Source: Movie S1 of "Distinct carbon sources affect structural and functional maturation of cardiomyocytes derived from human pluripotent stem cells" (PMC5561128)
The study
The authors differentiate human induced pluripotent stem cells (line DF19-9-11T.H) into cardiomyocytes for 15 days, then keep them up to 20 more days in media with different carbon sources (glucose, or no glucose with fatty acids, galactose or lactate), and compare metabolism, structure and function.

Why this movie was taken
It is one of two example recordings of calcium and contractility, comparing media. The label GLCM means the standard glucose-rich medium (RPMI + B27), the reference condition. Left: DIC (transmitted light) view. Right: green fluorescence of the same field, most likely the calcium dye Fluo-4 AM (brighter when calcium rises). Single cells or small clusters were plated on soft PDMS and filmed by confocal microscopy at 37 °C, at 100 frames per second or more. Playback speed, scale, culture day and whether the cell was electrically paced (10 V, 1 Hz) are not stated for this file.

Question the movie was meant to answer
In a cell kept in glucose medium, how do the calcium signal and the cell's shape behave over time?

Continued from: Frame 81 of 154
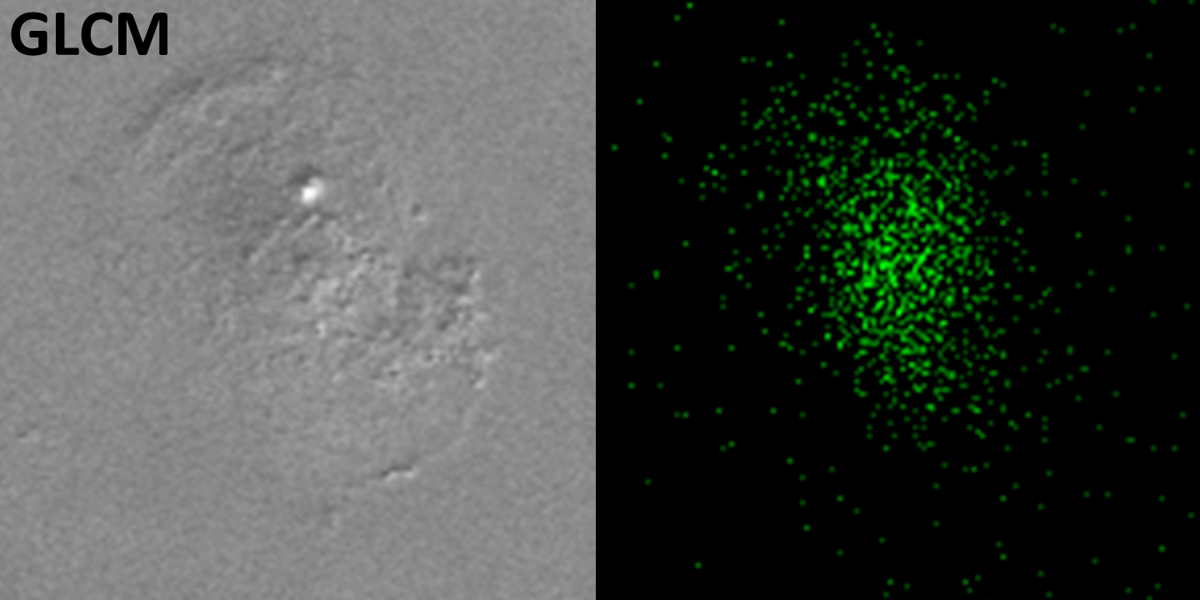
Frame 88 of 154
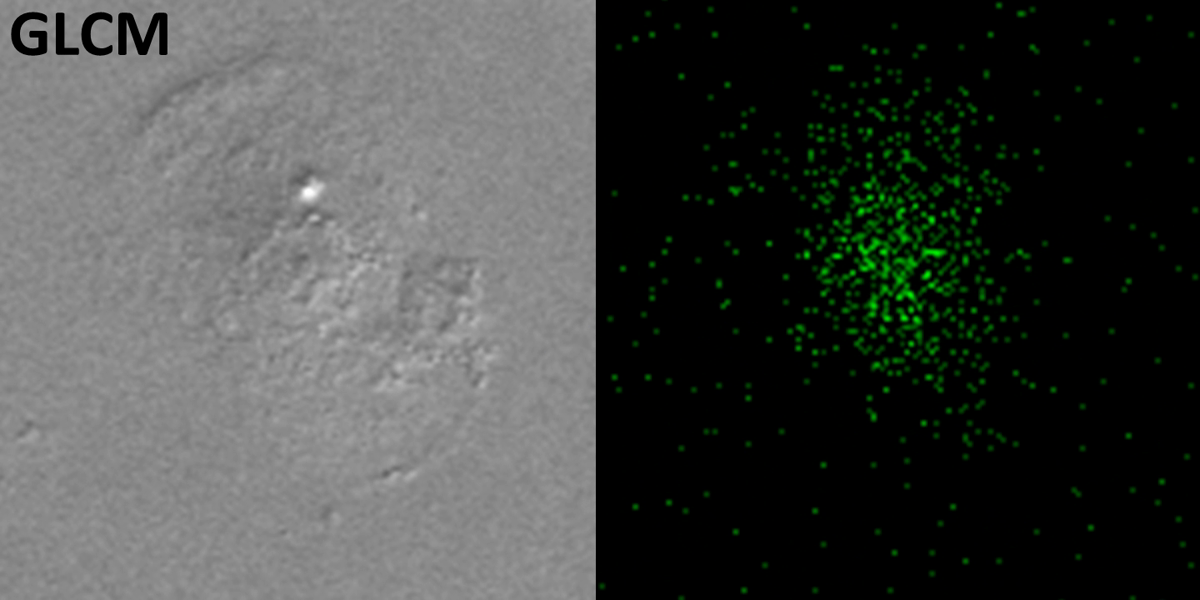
The cardiomyocyte is again relaxing and clearing calcium, in frames that repeat 32 to 38. The presumed Fluo-4 signal over the thick middle falls from about 60 % to about 20 % of its rise, without a second release. It dims across the whole middle rather than behind a retreating front, as expected if SERCA and the sodium-calcium exchanger work throughout the cell.

Shortening falls over the same frames from about half to about a fifth of its maximum, as the two ends move outward. It peaked later than calcium and yet has come down with it, so the fall in shortening is the steeper of the two. In other human iPSC-derived cardiomyocytes, contraction also falls more steeply than calcium, which keeps a longer tail (PMC5754453). Cooperative switching-off of the thin filament, together with recoil of the strained PDMS, probably explains this: below a certain calcium level, cross-bridges are lost quickly even though some calcium remains. The marks on the substrate beyond the cell show no recoil in step with it. The replay cannot show that relaxation repeats from beat to beat.

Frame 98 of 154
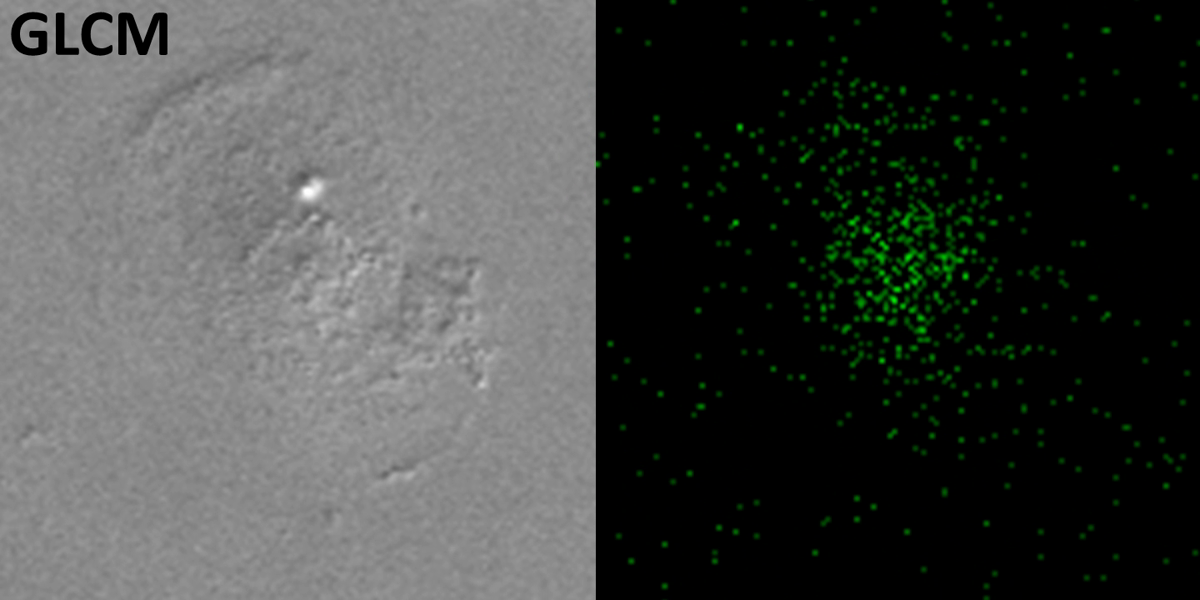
The cardiomyocyte is again finishing its cycle, in frames that repeat 39 to 48. The presumed Fluo-4 signal over the thick middle falls through its last fifth and reaches the resting level by about frames 95 to 96, with the margins there slightly sooner. As free calcium falls, SERCA and the sodium-calcium exchanger probably slow, while troponin, other buffers and the dye release bound calcium. A small bright cluster at the edge of the middle in frames 90 and 95 lies close to a spot that is also bright at rest, so locally dense dye, with photon noise, explains it better than a spark.

The ends of the cell return to their resting positions in DIC by about frames 91 to 92, so relaxation is mechanically complete just before the last of the calcium signal in the middle has gone. That order is expected if the remaining calcium is too low to keep many cross-bridges attached, or if part of it is in the nucleus, away from the myofibrils. Being the same beat, this tail is not evidence that calcium removal is repeatable.

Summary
The cardiomyocyte shows one calcium cycle and one small contraction, which the movie replays. Frames 51 and 100 match frame 1 down to the random photon speckle, which a living cell cannot repeat, so there is only one independent beat, in frames 1 to 49.

Calcium is low through frame 16 and jumps in frame 17, when the presumed Fluo-4 signal makes about four fifths of its rise. It is highest at about frames 21 to 26, then falls gradually to rest by about frame 45. The fast rise fits an action potential opening L-type channels and triggering ryanodine-receptor release; the slower fall fits removal by SERCA and the sodium-calcium exchanger. The ends of the cell start moving toward each other at about frames 19 to 20, are closest at 27 to 29, and are back at rest by about 41 to 42. Real time is unknown.

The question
The movie answers it for one beat. In glucose medium, this cell's calcium rises across the cell within about one frame, stays high for roughly ten, and returns to rest over about twenty. Shape follows: the cell shortens by about 1 % of its length, starting two to three frames after calcium and peaking as calcium begins to fall. The movement converges on the cell's middle and reverses, while marks beyond the cell do not follow it, so contraction is more likely than focus change. The companion recording labelled GFAM, also one looped stretch, shows a similarly small shortening but has not returned to resting calcium when it loops. One cell each, with unknown timing, cannot show rhythm, pacing or a medium effect.

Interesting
Calcium rises at the middle and margins with no resolved front, although human iPSC-derived cardiomyocytes lack T-tubules (PMC4586503). Thinness may bring release sites close to the surface membrane. I am fairly sure of the abrupt rise, but not of its synchrony within a frame. Fast line scans, with nifedipine or ryanodine, would test it.

Shortening peaks after calcium and then falls more steeply. Time for cross-bridges to build force, then cooperative detachment and PDMS recoil, could explain this. Confidence in the order is good, in its cause low. Beads in the PDMS and blebbistatin would show whether the movement is force.

The thick middle stays brightest and clears last, even against its own peak: by frame 31 the margins have lost about two thirds of their rise and the middle only one third. Slower nuclear calcium, as in rat ventricular cells (PMC6373492), would fit, but so would different dye or buffering. Confidence in the pattern is fairly high, in its cause low. A nuclear stain and a ratiometric calcium indicator would distinguish these.

